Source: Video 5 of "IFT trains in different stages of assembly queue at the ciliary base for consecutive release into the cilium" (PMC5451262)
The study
IFT trains are large protein assemblies that carry cargo in and out of cilia. The authors image and photobleach fluorescently tagged IFT proteins, mainly in the green alga Chlamydomonas, to study where the proteins in the pool at the ciliary base come from and how trains are assembled. They also examine other cell types for comparison.

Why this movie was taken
It is the photobleaching (FRAP) test in the ciliate Tetrahymena thermophila, which has about 800 motile cilia. The cells express GFP-Dyf-1 (IFT70, labelled IFT70-GFP in the frames), an IFT-B protein, in a null background; the white signal is this protein. Cells were held still by compression, with nickel to inhibit axonemal dyneins, and filmed by TIRF microscopy. A focused laser was moved along one cilium to bleach it together with its base. The arrow marks the basal body of that cilium. Single panel; acquired at 10 frames per second; most over-exposed frames of the bleaching step were removed. The timer reads mm:ss, from 00:00 to 01:25. No scale bar is visible.

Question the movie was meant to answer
After one cilium and its base are bleached, what happens to the fluorescence at the base and in the cilium over time?

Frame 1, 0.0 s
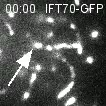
Each Tetrahymena cilium is a microtubule axoneme growing from a basal body and maintained by IFT trains, polymers of IFT-A and IFT-B complexes. From work in many ciliated cells, kinesin-2 carries trains to the tip, where they are remodelled, and IFT dynein brings them back. IFT70-GFP, an IFT-B subunit, reports both the trains and the pool at the base. Because this fusion replaces the missing native protein, the trains should depend on it. Nickel is there to stop beating by inhibiting axonemal dyneins.

The cilium has not yet been bleached and is well loaded: IFT70 is concentrated at the arrowed basal body and continues as a separate spot and then long, bright stretches along a nearly straight shaft. The bright bend at the far end may not belong to one cilium: a fainter cilium above the target curves down to the same place, so the target's distal part may lie against that cilium's end. The uneven signal suggests trains, or clusters of them, separated by sparser regions, though one frame cannot give their direction. Other cilia carry IFT70 too, some only in part within the thin TIRF field, so isolated spots could be bases, trains or tips.

Bleaching the cilium together with its base removes both local sources of visible IFT70. If the base then brightens first and trains follow, fresh protein must arrive from the cell body; a closed pool recycling between base and cilium would stay dark.

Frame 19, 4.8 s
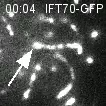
The arrowed cilium is still unbleached, and this stretch records its baseline: IFT70 is being redistributed along the shaft while both ends stay loaded. The discrete cluster just beyond the basal body creeps slightly toward the base for about two seconds. It is then replaced by several smaller clusters, leaving a spot mid-shaft and a gap before the distal stretch. Trains moving past one another, or clusters splitting and merging, could produce this.

The slow creep is much slower than the movement in a neighbouring cilium, so that cluster may be a paused or hindered train, perhaps because of compression. Successive trains occupying nearly the same place are another possibility.

The base and the distal end remain bright throughout, as expected if IFT70 dwells there longer than along the shaft, although the end of the upper cilium may add to the distal signal. In the faint curved cilium, a patch moves away from the heavily loaded far end for about three seconds, so directed transport is not confined to the target. That movement would be a return train if the loaded end is the tip, and such cilia can serve as unbleached references.

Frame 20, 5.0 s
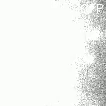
The bleaching laser is now on, destroying the fluorescence of IFT70-GFP in the arrowed cilium and its base. GFP's chromophore is damaged by intense light, but the IFT70 it is fused to generally survives. Trains, motors and the basal pool should therefore still be present and probably still working, only dark. Any signal that later returns here must be carried on unbleached molecules brought in from elsewhere, because new GFP is made and matures over many minutes.

The light floods the detector and hides the target cilium and most of its neighbours, so this frame cannot show how much IFT70 has been bleached or how the trains are behaving. The glare also spreads far wider than a focused beam would bleach. How much IFT70 was lost from nearby cilia, or from cytoplasm under the base, has to be judged once they are visible again.

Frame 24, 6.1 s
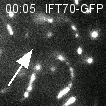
The bleach has worked where it matters: the arrowed basal body and the straight shaft have lost their visible IFT70, both the basal concentration and the clusters that led away from it. The trains are probably still there, but dark. This is the starting point for recovery, with no clear refilling of the base yet.

At the former bend, the arm along the target's shaft is gone but a compact bright spot remains where the upper cilium ends. The bend was therefore probably two cilia lying against each other, and the spot is probably the unbleached end of the upper one; an incompletely bleached target tip is the alternative.

Bleaching was local. A nearby cilium keeps a bright spot at one end and a beaded row of IFT70 clusters, and the curved cilium on the other side keeps its patches and strongly loaded far end. Their IFT70 was therefore largely spared, as expected if the broad glare was mostly scattered light and detector saturation. They remain useful references.

A few faint spots remain around the dark zone. They could be partly bleached bases or structures deeper in the TIRF field, so they should not be counted as recovery. The cell body probably still holds a large unbleached IFT70 supply, and the next question is whether the base takes it up before trains reappear.

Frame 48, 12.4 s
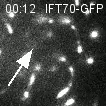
The bleached basal body has not yet rebuilt a visible IFT70 pool, and no trains leave it during these six seconds. The dark area around it does become hazier, which fits unbleached IFT70 diffusing in through the cytoplasm. That haze is too faint and unfocused to count as recovery at the base. Soluble protein may thus arrive within seconds, while its capture at the base takes longer, perhaps because docking sites are still occupied by dark IFT70; that delay is a guess at this stage.

The unbleached neighbours transport IFT70 in both directions. In the curved cilium, a cluster separates from the patch at one end and advances toward the heavily loaded far end. Meanwhile, from about 8 s, a fainter spot leaves that far end, runs the opposite way about twice as fast, and meets the advancing cluster mid-shaft at about 11 s. If the loaded end is the tip, it is a return train, so IFT dynein is probably still working despite nickel and compression. In the upper cilium, a small spot stays put for about two seconds, then closes on a bright, stationary cluster. The base's darkness therefore does not reflect a general IFT arrest. The spot at the end of the beaded cilium dims and blurs, perhaps from focus change or bleaching, making it a weaker reference.

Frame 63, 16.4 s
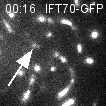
The bleached basal body now holds a small amount of fluorescent IFT70: a weak, patchy signal has appeared at the arrow tip, about eleven seconds after bleaching and much dimmer than nearby compact spots. No train yet leads away from it. With the cilium's own IFT70 bleached, this probably came from the cell body, although an incompletely bleached remnant is possible.

Its onset is earlier than its sudden appearance suggests. A diffuse signal at the base rises gradually above its surroundings over the preceding three to four seconds, which favours arriving protein over a fixed remnant. Focus then shifts toward the cell surface just before this frame: several hazy spots sharpen together while parts of some shafts dim, and the basal signal sharpens with them. Those spots are probably neighbouring basal bodies with their IFT70 pools; their abrupt brightening is not accumulation.

The curved cilium kept transporting: its advancing cluster nears the heavily loaded far end but has not yet joined it, and the patch behind it shifts slightly along the shaft.

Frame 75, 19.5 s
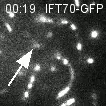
The bleached basal body keeps a small fluorescent IFT70 pool but does not visibly enlarge it, and no train leaves it. The weak patch stays near the arrow tip throughout these three seconds, changing shape without brightening steadily. Its persistence argues against noise. Spots elsewhere that sharpened with the earlier focus change now fade, so a small gain at the base could be masked. Fresh IFT70 is probably accumulating slowly, but a bleaching remnant remains possible.

Unbleached cilia keep moving and reshaping their trains. In the curved cilium, the small cluster on the distal shaft joins the heavily loaded far end within about two seconds, while fainter material continues along the shaft behind it. In the cilium above the target, one elongated patch divides into two clusters, as if overlapping trains separated. In the beaded cilium, IFT70 stretches into a streak and then resolves into three clusters, with direction unclear. Ongoing transport here makes a cell-wide IFT arrest an unlikely reason for the target's silence.

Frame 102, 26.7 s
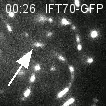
The bleached basal body is now clearly rebuilding its IFT70 pool: the patch at the arrow tip brightens and ends up larger and brighter than the small neighbouring spot it matched about six seconds ago. Both dim together in a brief focus lapse near 23 s, but only the base then rises above its earlier level, so focus alone does not explain the gain and a static bleaching remnant becomes less likely. Unbleached IFT70 is probably arriving from the cell body and docking. The patch lengthens toward the ciliary side, perhaps as a train assembles, but no distinct train has detached. At most, an extremely faint streak drifts outward along the shaft between about 20 and 25.5 s; it barely exceeds noise and could be a first train carrying very few unbleached molecules.

The unbleached cilia continue to move trains. In the cilium above, a cluster stretches, splits in two, and its leading part nears the stationary cluster farther along. In the curved cilium, a cluster advances toward the loaded far end, then slows. The base is therefore clearly accumulating protein before any clear export resumes, about 20 seconds after bleaching.

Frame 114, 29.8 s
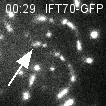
The bleached basal body's renewed IFT70 pool is dividing into a main patch at the arrow tip and a small cluster on its ciliary side, perhaps the first fluorescent train forming since the bleach. The elongated patch pinches over about two seconds, and by 29.8 s a gap separates the two. The main patch dims slightly while small spots nearby sharpen, so focus alone is unlikely to explain the split, and some IFT70 may have shifted from pool to cluster. The cluster has scarcely advanced beyond the patch's former edge, however, so it could still be docked, awaiting cargo or active kinesin-2; export is not yet shown.

Neighbours show such clusters leaving larger ones. In the curved cilium, a faint cluster buds from the proximal patch and creeps distally, while the brighter one ahead moves toward the loaded end. In the beaded cilium, a piece leaves the end cluster and joins the middle one, possibly a returning train, though its polarity is unknown.

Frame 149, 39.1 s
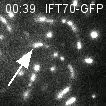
The refilled basal body sends out its first distinct fluorescent train, a very faint one. The cluster that had pinched off creeps along the shaft until about 33 s. A dim spot then separates from it and advances steadily, covering roughly two thirds of the way to the former distal end by 39.1 s. It follows the straight line of the bleached shaft, so this is transport along the target rather than haze or focus drift, with kinesin-2 the likely motor. The rest of the cluster stays near the base and weakens to a faint tail. The train's dimness suggests that it is built mostly of bleached IFT70 with a few fresh molecules, which would fit dark complexes already waiting at the base.

The basal body is still accumulating unbleached IFT70 meanwhile: its patch brightens over these nine seconds into a compact, elongated pool, while most other spots change less. That favours continued capture from the cell body.

In the curved cilium, the leading cluster merges with the loaded far end by about 34 s. The proximal patch stretches along the shaft, then resolves into two spots that stay near its original position and a fainter stretch farther along, consistent with overlapping trains separating.

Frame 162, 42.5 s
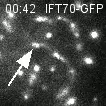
The first faint train keeps creeping outward along the target's straight shaft, more slowly than before, while the base prepares more IFT70 behind it. The dim spot covers only a small part of the shaft in these three seconds, so it may be slowing as it nears the distal end. The main basal patch holds steady for about two seconds, then shortens by 42.5 s as a faint streak appears on its ciliary side. Part of that streak bends toward the proximal end of the curved cilium. Focus slips at the same time, blurring the loaded far end and other cilia, so it may include out-of-focus material from the curved cilium's own proximal part as well as IFT70 leaving the pool. The faint train's straight path favours the curved cilium being a separate, unbleached neighbour.

The two clusters at the curved cilium's proximal end broaden and nearly join while barely advancing, suggesting crowding or pausing.

In the cilium above, an elongated patch advances. Behind it a new small cluster appears by about 40.5 s and creeps the same way while the spot just ahead of it thins, as if one train were following another.

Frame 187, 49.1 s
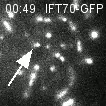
The recovering basal body is now exporting brighter trains: two IFT70 clusters leave its pool in succession, about 40 seconds after bleaching, following the much fainter first train. The leader hangs just beyond the base until about 44 s, then advances, with its fastest steps at the end. The second appears behind it by 47 s and follows steadily. Both lie along one nearly straight path, the one the cilium occupied before bleaching, so kinesin-2-driven transport explains them better than focus. Unbleached protein recruited to the base is thus probably being built into outgoing trains. The basal pool persists, though more compact, so it is only partly spent or is being replenished. These trains are brighter than the first but still dim, perhaps because they mix fresh with dark IFT70.

This path misses the two clusters on the curved shaft, which supports that shaft being a separate cilium.

Transport elsewhere continues: in the beaded cilium, IFT70 from the end cluster stretches out and joins the middle one.

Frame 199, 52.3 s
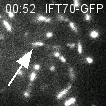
The refilled basal body keeps feeding outgoing IFT: the two trains that left it continue outward, and its pool may be shaping a third. Each train advances by a similar distance along the same path, so their spacing is roughly kept, which favours motor-driven transport, probably by kinesin-2, over diffusion. The leader spreads into a faint double patch by about 50 s, then compacts farther out, close to the upper cilium's stationary cluster, perhaps by catching fainter material ahead of it. The follower dims to a smear as it goes, possibly by leaving the thin TIRF field. The basal pool stays bright and lengthens toward the shaft, so unbleached IFT70 is probably still being supplied, but nothing new has detached.

In the upper cilium, two clusters overlap into one streak. A small piece then runs ahead and joins the stationary cluster by 52.3 s, while most of the rest regroups into a compact train behind it.

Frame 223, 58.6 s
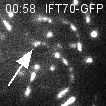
The refilled basal body sends out a third bright train, so recovery is now a repeated cycle of loading and export. The extended pool splits into a base patch and a small cluster by 53.3 s. The cluster lingers just outside the base until about 55 s, then dims and stretches. By 58.6 s a faint patch lies well along the earlier trains' path, with a weak remnant behind it, so the train may have split on leaving. This pause followed by faster travel repeats the departure of the leading bright train and suggests that release or motor activation is a slow step. The base keeps a smaller, dimmer pool.

The leading bright train advances briefly, then stops beside the upper cilium's stationary cluster and broadens. It stops where the target's bright shaft ended before bleaching, so it has probably reached the tip, although an obstruction is possible. The second drifts outward until about 56.5 s, then becomes too faint to follow.

In the curved cilium, the leading proximal cluster separates distally from its rounded partner, while fainter beads resolve ahead of it.

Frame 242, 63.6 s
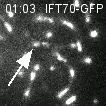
The refilled basal body continues to supply the cilium, and IFT70 it exported is now gathering at the distal site where the first train stopped. The third train tightens into a compact spot, travels outward in uneven steps while fading, and reaches that patch by about 62 s. The patch itself does not move, but becomes brighter and more compact. Arrival and stopping at the same place favour a ciliary tip, where trains typically pause for remodelling, although a bend or obstruction remains possible. No return train is visible.

Near the base, the weak remnant I described brightens by about 61 s and stays just outside the dimming pool, so it is probably the next train loading or awaiting release rather than debris from the third.

In the upper cilium, a fragment runs ahead and merges with the stationary cluster while material regroups behind it. In the curved cilium, the leading cluster advances distally and its rounded partner stretches after it, shedding a small forward piece, so transport continues in unbleached cilia too.

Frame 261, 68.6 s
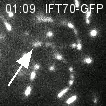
The refilled basal body releases more IFT70 into the cilium, this time as a loose, stretched cluster rather than a compact train. The cluster waiting just outside the base holds together until about 65 s. It then draws out along the path the earlier trains took and ends as a faint smear farther along, perhaps several small trains leaving together. The base patch fades and broadens too, but the proximal part of the upper cilium blurs at the same time, so focus probably explains some of the dimming, and the pool need not be running out.

The IFT70 gathered at the suspected tip stays in place without clearly growing, and no train is seen returning from it.

The curved cilium shows the same shedding from an unbleached store: its proximal patch sends beads forward by about 65 s and shrinks to a round spot, while the leading cluster creeps toward the loaded far end with smaller ones behind it. In the upper cilium, a streak splits and fragments advance toward the stationary cluster.

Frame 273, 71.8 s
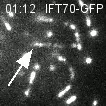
The refilled basal body is still loading and exporting IFT70, and its cilium now also shows a probable return train. The pool sharpens into a brighter, elongated patch with two cores, supporting the earlier view that it had not run out, although better focus probably contributes. The loose cluster outside it lingers until about 70 s, then advances by 71.8 s, leaving a weak trail back to the base. A very faint spot leaves the suspected tip at about 69.5 s and runs toward the base, faster than the outgoing material, meeting it mid-shaft by about 71.5 s. The tip patch weakens by about a quarter as this spot departs. That timing favours IFT70 turning round at the tip and returning, probably with IFT dynein, and it makes an obstruction less likely.

The upper cilium shows trains moving in convoy: its leading cluster catches a nearly stationary small spot and stretches toward the stationary cluster, while a second train follows into its former place. In the beaded cilium, a piece again leaves the end cluster and joins the middle one, shrinking its source. In the curved cilium, a bead merges with the loaded far end.

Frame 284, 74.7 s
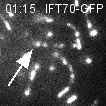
The refilled basal body has separated another train from its pool, while IFT70 now moves both ways in its shaft. The pool's outer core pulls away by about 73.4 s, then stays just outside the base, leaving a rounder basal patch. So the two cores were probably pool and next train, and the pause again points to slow release or motor activation. Farther out, a faint cluster advances until about 73.6 s, slows, and ends as a small spot short of the suspected tip, with a weaker patch behind it. The earlier return spot merges with this outgoing material and cannot be followed to the base. A second, fainter spot seems to leave the tip at about 73 s in the same direction, while the tip patch stays dimmer than before the first one left. Both support turnaround and return at the tip, though the second is close to noise.

In the upper cilium, the second train catches its leader and forms one streak by 73.4 s. The streak then splits, its front joining the stationary cluster, as if trains queue there. In the curved cilium, the bright proximal cluster moves distally while a rounded patch brightens behind it, probably the next train loading.

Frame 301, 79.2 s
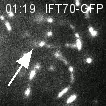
The refilled basal body appears to be committing much of its pool to a larger train. Its brightest IFT70 tightens and shifts step by step toward the shaft, leaving only haze at the original position by 79.2 s. The train stands about one patch-width out, near where earlier trains paused, so it may still be docked, and focus could exaggerate the emptied base.

The train ahead advances until about 77 s, stalls, then thins to a smear. Farther out, the cluster short of the suspected tip creeps until about 78 s, then advances and becomes continuous with the tip patch. A second arrival there supports tip accumulation, though material spreading back from the tip could contribute to the bridge; no return train is resolved.

In the upper cilium, one train joins the stationary cluster by 76.3 s and the next compacts in its place. In the curved cilium, a forward bead draws out toward the loaded end as the proximal cluster stretches and fades.

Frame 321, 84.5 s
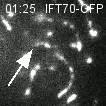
The refilled basal body has released its larger train and is already taking up more IFT70 behind it. The train barely moves until about 82 s, then lengthens and advances about one patch-width by 84.5 s, so it was held near the base rather than permanently docked. A weak, elongated patch grows where only haze remained, probably fresh protein from the cell body, though some could have been left by the train. Farther out, the material bridging to the suspected tip compacts beside it, supporting delivery there; no return train is resolved.

In the upper cilium, a train joins the stationary cluster by 80 s, and two new beads follow as the proximal store dims. Beads in the curved cilium string out to its loaded end.

Over the whole movie, the base recovered before trains emerged, favouring supply from the cell body over closed recycling between base and cilium. Recovery is still partial, presumably because dark IFT70 remains.

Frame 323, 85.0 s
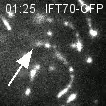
The refilled basal body and its outgoing trains barely change in this last half-second, which is too short for another round of loading and release. The larger train stays compact near the base with almost no advance, so its release is still slow or it has paused again. The weak IFT70 patch behind it persists but does not clearly grow, so renewed uptake there remains only probable.

A faint spot just ahead of the train lies between it and the proximal streak of the curved shaft, so base, train, spot and streak happen to form one smooth arc in these frames. The train itself still sits on the straight line that earlier trains followed from this base to the suspected tip, the same line the cilium occupied before bleaching. The curved shaft is therefore most likely a neighbouring cilium that passes close by, and the suspected tip most likely belongs to the target.

On the curved shaft, a bead creeps into the loaded far end. In the upper cilium, the leading bead spreads into a smear, with little net travel.

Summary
IFT trains carry proteins from the base of a cilium to its tip and back. The base therefore needs a supply of IFT proteins, here followed with IFT70-GFP. Before bleaching, the arrowed cilium was loaded at its basal body and along a nearly straight shaft, its distal end lying against the end of another cilium. The laser, on at about 5 s, left base and shaft dark by 6.1 s, while neighbouring cilia kept trains moving in both directions. A diffuse signal at the base rose from about 12 s, was distinct by 16.4 s and clearly grew by 26.7 s, probably as unbleached IFT70 arrived from the cell body and docked. A cluster pinched off by 29.8 s, and from about 34 s a very faint train left it along the shaft. Two brighter trains moved outward between about 44 and 56 s, a third between about 55 and 62 s, and further material followed, including a larger train released after 82 s. All followed the line of the original shaft, so the nearby curved cilium is most likely a neighbour. From about 53 s exported IFT70 gathered at the suspected tip. At about 69.5 s a faint spot left there toward the base as the tip dimmed, probably a return train. Recovery of the shaft remained partial at 85.0 s.

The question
After bleaching, IFT70 fluorescence returned first at the base and then in the cilium as outgoing trains. The base was dark at 6.1 s, weakly labelled by 16.4 s and strongly refilled by 36–39 s. A faint train travelled from about 34 s and brighter ones from about 44 s. The movie answers the order of events clearly: the base refills before distinct trains emerge, so the pool is open and probably supplied from the cell body, not only by recycled ciliary protein. It answers the amount only partly. On the display scale the base came close to its earlier brightness before the large train left it, and the shaft reached about 40%, but the unbleached signal was partly saturated, so both fractions are upper limits. Focus also drifted. An incompletely bleached remnant, or some contribution from the cilium touching the tip, cannot be fully excluded.

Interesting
1. Trains paused just outside the basal pool before travelling (about 27–33, 53–55, 61–65 and 79–82 s). Release, motor activation or entry through the transition zone may be slow. In C. elegans, single kinesin-II motors also pause at the base, but for under a second, and speed up after the transition zone (PMC11043347). I am fairly sure of the pauses and unsure of the cause. Two-colour imaging with transition-zone and kinesin-2 markers would test it.

2. The first train was very faint, and brighter ones came about 10 s later, well after the base had begun to refill. Dark IFT70 already queued may have left first, with new protein added gradually behind it. Confidence is moderate; an even fainter streak at 20–25 s may be an earlier case. Bleaching the base alone and measuring how train brightness rises across many cilia would test this.

3. Outgoing trains were easy to see in the target, but return traffic was scarce: only one probable return train and a fainter candidate, at about 69.5 and 73 s. A neighbouring cilium showed a faster, opposite-moving train at 8–12 s, so nickel and compression probably do not block IFT dynein. Return trains may be too dim to see, partly because many carry dark protein, or may leave the tip as small pieces. I am fairly sure of the imbalance in what is visible, not of its cause. Bleaching only the tip, in gently held cells without nickel, would help.

